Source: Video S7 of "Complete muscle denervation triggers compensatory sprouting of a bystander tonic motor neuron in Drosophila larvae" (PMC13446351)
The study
Dorsal-longitudinal (DL) body-wall muscles 1, 2, 9 and 10 normally each receive their own tonic motor neuron (MN1, MN2, MN9, MN10) plus one shared phasic neuron, MN-Is. The authors kill or silence chosen neurons and examine the spared MN1, the muscles and crawling.

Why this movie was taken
It is one of a set comparing muscle activity between genotypes. In this third-instar larva, the CQ and 27E09 LexA drivers express the cell-death gene reaper to remove MN2, MN9, MN10 and MN-Is. MN1 (94G06-Gal4) carries GtACR1, a light-gated chloride channel that silences neurons; the larva was fed its cofactor ATR and exposed to light. Muscles express the calcium sensor GCaMP6f (44H10 enhancer), brighter when calcium rises. The intact larva is held under a coverslip on agarose and filmed with a 5x objective during forward peristalsis. A text card opens the file, followed by a single view, apparently in blue-purple false colour; the colour scale, frame interval and scale bar length are not given. No muscle is labelled in the frames seen.

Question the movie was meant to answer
With MN1 silenced and the neighbouring motor neurons removed, what calcium activity and contraction, if any, do the DL and other body-wall muscles show during peristalsis?

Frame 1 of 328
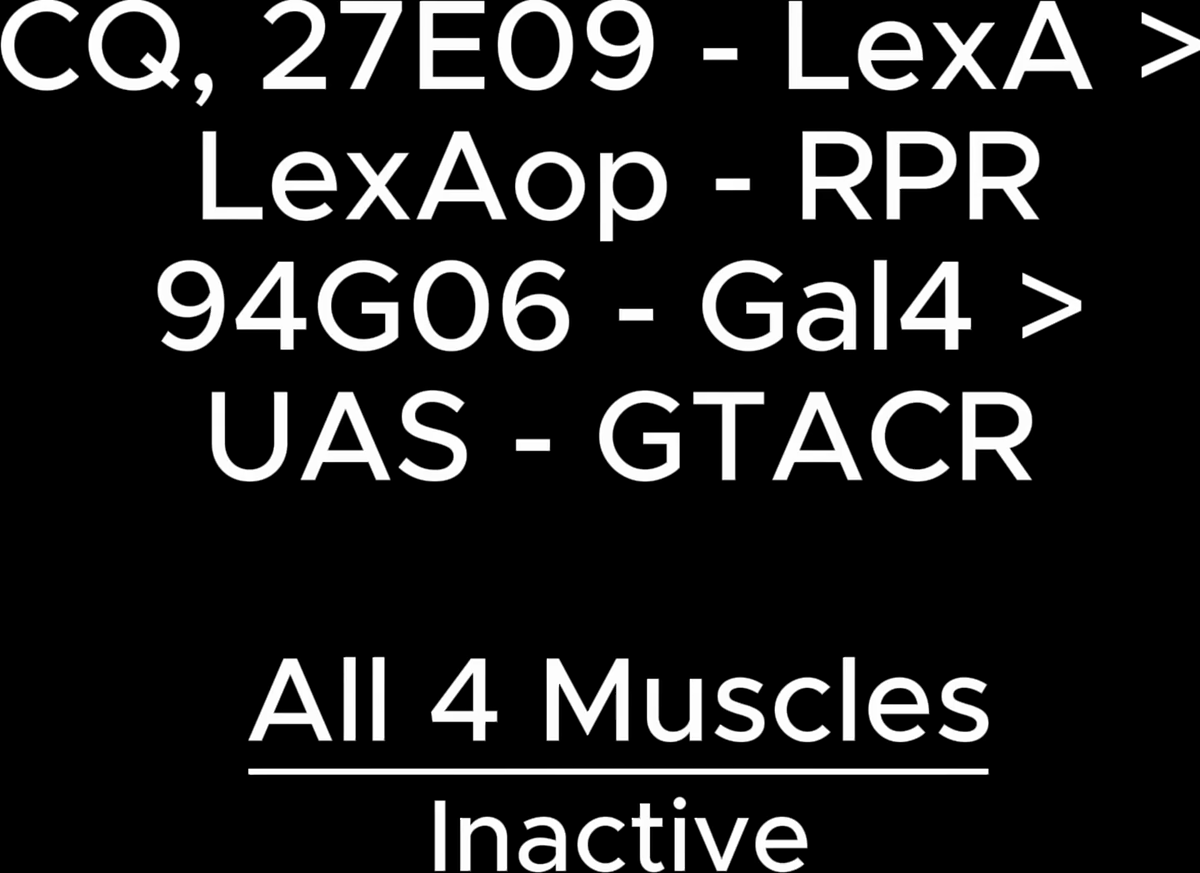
Each half-segment of a *Drosophila* larva carries about 30 muscle fibres, and forward crawling is a wave of contraction passed from tail to head by the ventral nerve cord. Motor neurons release glutamate, the fibre depolarizes, calcium enters and the fibre shortens, so GCaMP6f in the muscle should brighten with each contraction. Dorsal-longitudinal muscles 1, 2, 9 and 10 normally get two inputs: a tonic neuron of their own, and the phasic MN-Is shared among them. Here Reaper, which unleashes caspases by blocking their inhibitors, is meant to kill MN2, MN9, MN10 and MN-Is, leaving only MN1. GtACR1 then opens a chloride conductance in MN1 under light, which should clamp it below spike threshold.

The test is whether these four fibres have any remaining drive. Ventral and lateral muscles whose own motor neurons survive should still fire with the wave, giving an internal control. A silent DL fibre could still be shortened passively by its neighbours, so calcium and length must be read separately.

No larva is visible yet: the frame is a card giving the genotype and "All 4 Muscles Inactive". That is the authors' label for the expected or concluded state, and neither ablation nor silencing can be judged from it.

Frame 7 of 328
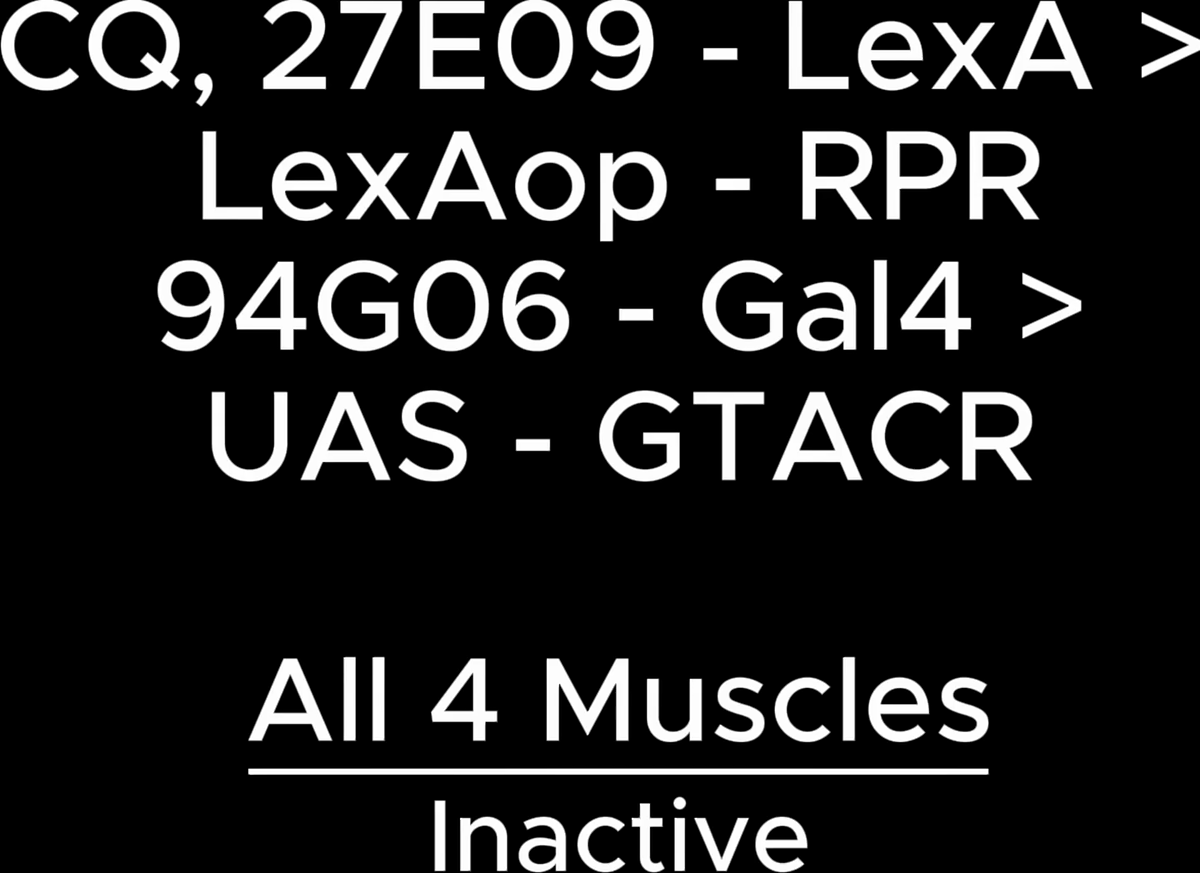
The larva has still not appeared: the genotype card is unchanged, so these frames carry no information about muscle calcium, contraction or the state of MN1.

One point will matter when the muscles come into view. The two manipulations work on different timescales. Reaper kills its target neurons during development, so the DL fibres have probably lived without those inputs for some time before filming, whereas GtACR1 silences MN1 only while light is on. The blue light needed to excite GCaMP6f probably opens GtACR1 as well, in which case MN1 would be shunted from the first imaging frame and the movie would contain no unsilenced baseline. Any DL calcium rise would then point to incomplete ablation, incomplete silencing or input from another neuron, and the comparison with MN1 active would have to come from the other genotypes in the set.

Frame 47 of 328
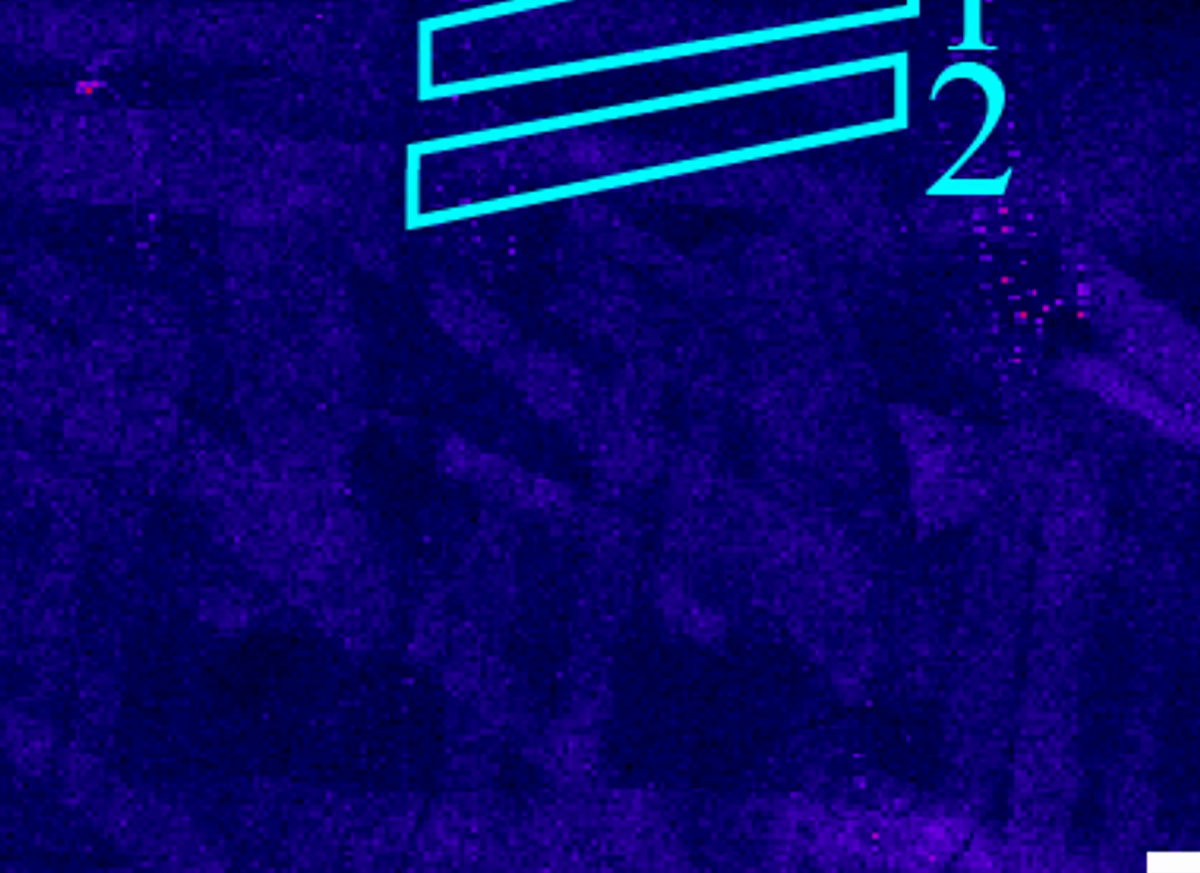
The body wall is now in view and looks close to rest: GCaMP6f is low in nearly every fibre, as expected between waves, when motor neurons are quiet and the muscles keep cytosolic calcium low. The outlined fibres, labelled 1 and 2 and presumably dorsal-longitudinal muscles 1 and 2, barely stand out from the surrounding tissue. That fits a loss of drive, but a normally innervated fibre at rest could look just as dim, so silence is not yet shown.

The lateral and oblique fibres below them are only faintly brighter, with the clearest signal in slanted fibres at one end of the field. Those fibres may be starting to fire, or may simply hold more sensor or lie in better focus. Isolated bright specks do not follow any fibre's shape, so they are not muscle calcium. The informative moment will be when these neighbours light up with a wave: muscles 1 and 2 should then stay dim if they have truly lost their input.

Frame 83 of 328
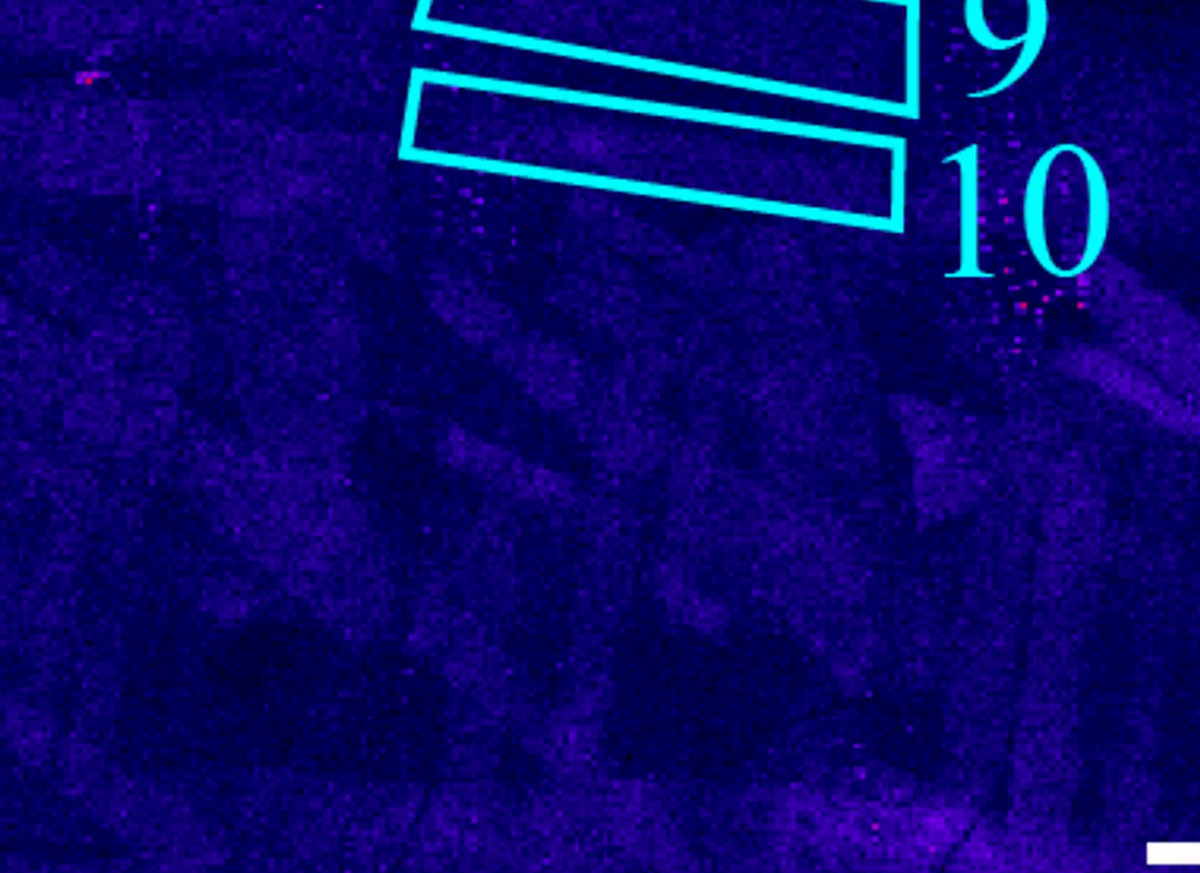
The body wall shows no new calcium activity or shortening here: the four outlined fibres stay dim, and the slanted neighbours are no brighter than before. That is not yet evidence of silence, because even the fine signal grain looks unchanged, so this is probably one still moment held for labelling.

The labels now mark muscles 9 and 10 where 1 and 2 were outlined, supporting the reading of all four as the DL group. The two pairs tilt in opposite directions across the same patch, as expected for overlapping muscle layers whose fibres cross. All four can therefore pull along the dorsal body wall, but the stacking blends their GCaMP6f signals at this magnification: a glow here could belong to either layer, with fibre angle the best clue. Conversely, if the patch stays dark while neighbouring fibres fire in a wave, that would argue that both layers lack drive.

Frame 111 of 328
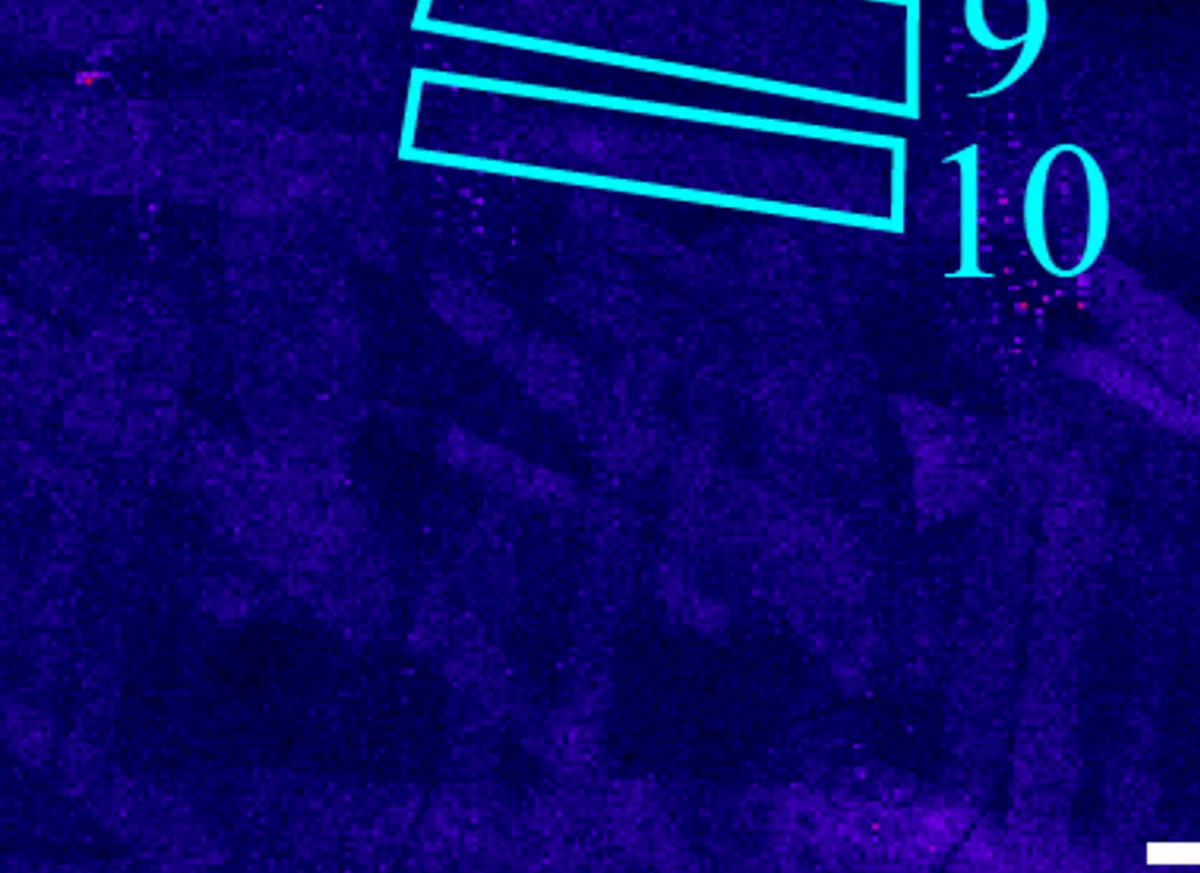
The body-wall muscles show no calcium rise or shortening over this interval: muscles 9 and 10, the slanted lateral fibres and the dark gaps between them all keep the same brightness and position. Even the fine signal grain repeats, which supports the earlier reading of a single moment held for labelling. This stillness therefore says nothing about how long the DL muscles stay quiet, and it cannot be counted as evidence that MN1 is silenced.

What it does give is a resting reference. The lateral fibres are visible above the gaps, probably from baseline GCaMP6f, while muscle 10 is nearly as dim as its surroundings, so a small calcium rise there could be hard to detect. Muscle 9 is partly cut off by the field edge, so its shortening will be harder to judge than its calcium. The test still awaits a peristaltic wave in the neighbouring fibres.

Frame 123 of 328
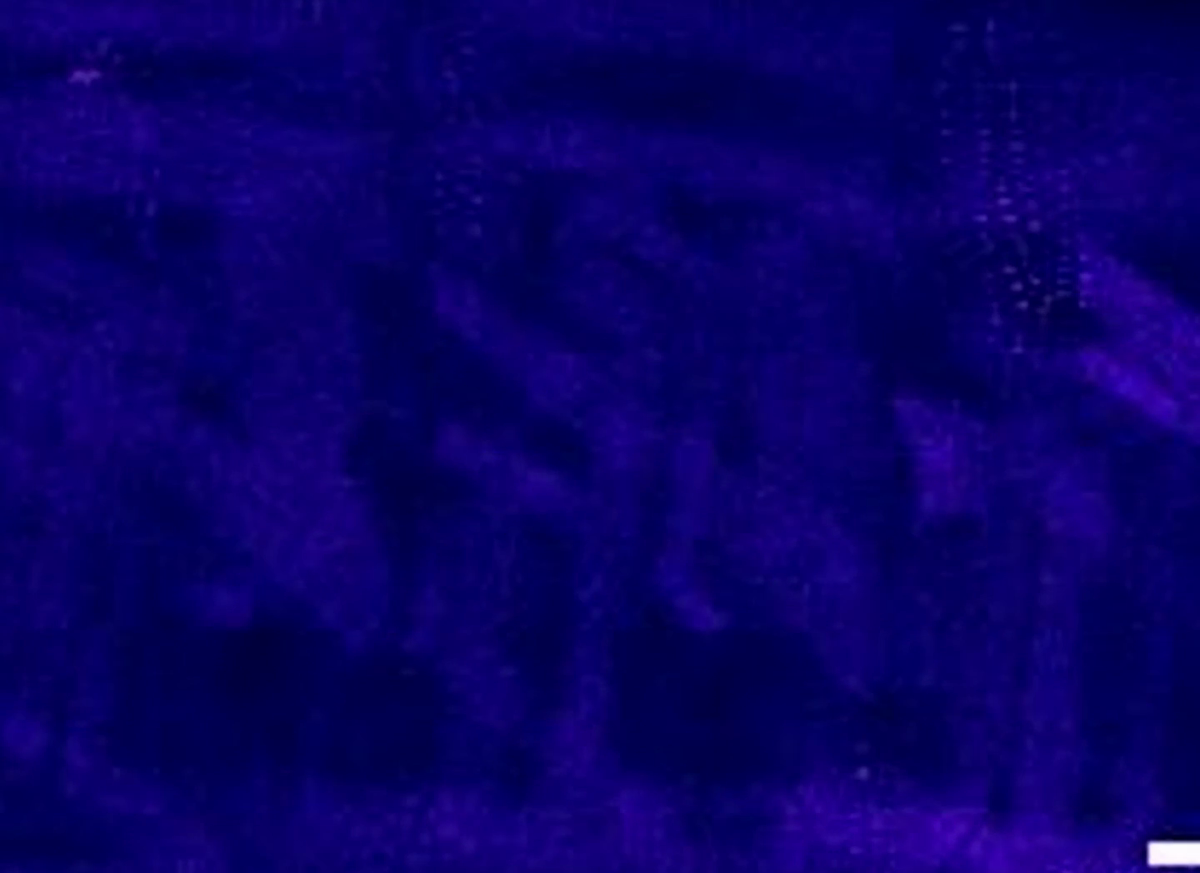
The body wall is still close to rest, with no clear wave of calcium through the fibres. The picture is no longer frozen: the outlines are gone and the fine grain now differs from the held frame, so DL quiet can only be counted from about here.

In the lateral body wall a narrow upright fibre looks crisper, but its GCaMP6f signal is no higher than before, and the slanted fibres at one end stay at their earlier level. There is therefore no sign yet that spared motor neurons are recruiting muscle; what shows is probably baseline sensor seen through less grain. The bright specks stand in rows along the segment borders, so they are probably cuticle features, not muscle calcium.

Where muscles 9 and 10 were outlined, no fibre-shaped glow appears. With neighbours barely active, that is consistent with lost drive but does not yet test it.

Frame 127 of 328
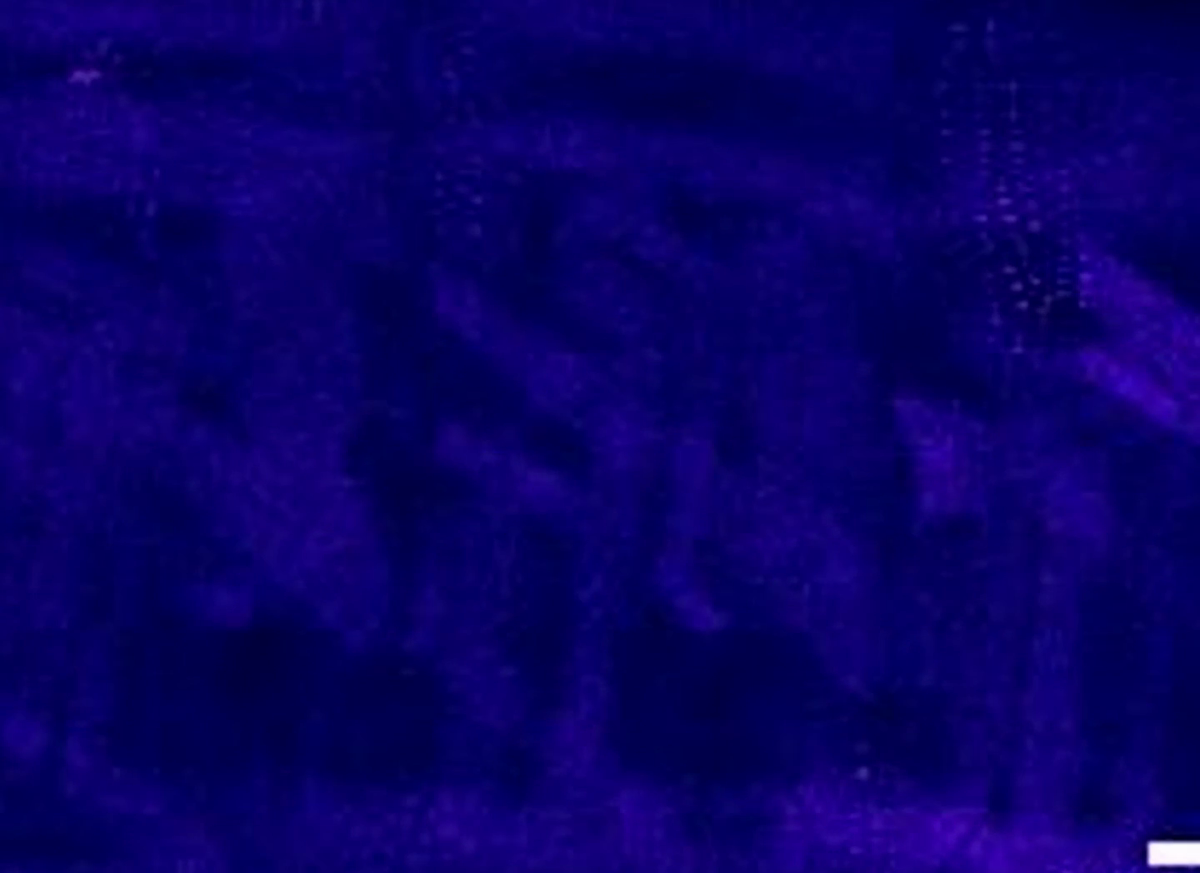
The body wall cannot be said to have changed here: this is the same moment as before, held for a few more frames, with even the fine grain repeated. The steady brightness of the narrow upright fibre and the slanted edge fibres therefore neither supports nor weakens early recruitment, since a fibre beginning to fire would look just as still in a held picture.

The region where the DL fibres were outlined shows no fibre-shaped glow, but its neighbours are equally quiet. The motor circuit is probably between waves, so the dimness of muscles 1, 2, 9 and 10 still cannot be credited to ablation or to GtACR1 in MN1.

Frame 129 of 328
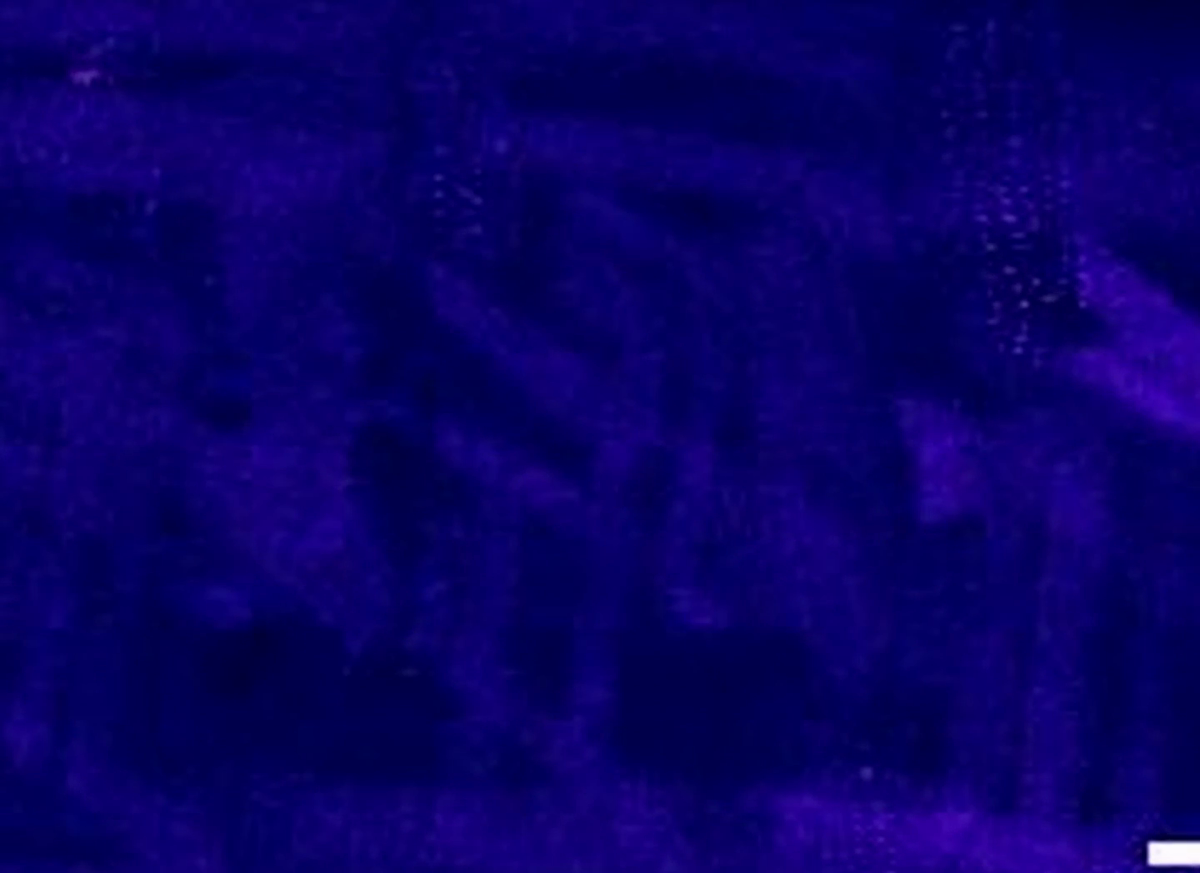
The slanted fibres at the edge of the field may be starting to take up calcium. Their GCaMP6f signal rises by roughly a tenth in both fibres of the pair together, and along the visible fibre and not just at one border. The rise is small, and the fibres have not clearly shortened, so a slight shift in tissue or focus could also explain it. If their spared motor neurons are beginning to fire, calcium should keep climbing, with shortening close behind.

Further along the body wall there is no matching rise: the narrow upright lateral fibre stays at its resting level. Any activity is therefore local, as expected if a wave were entering from that end. The DL region remains without a fibre-shaped glow, but its immediate neighbours are still quiet, so lost drive remains untested.

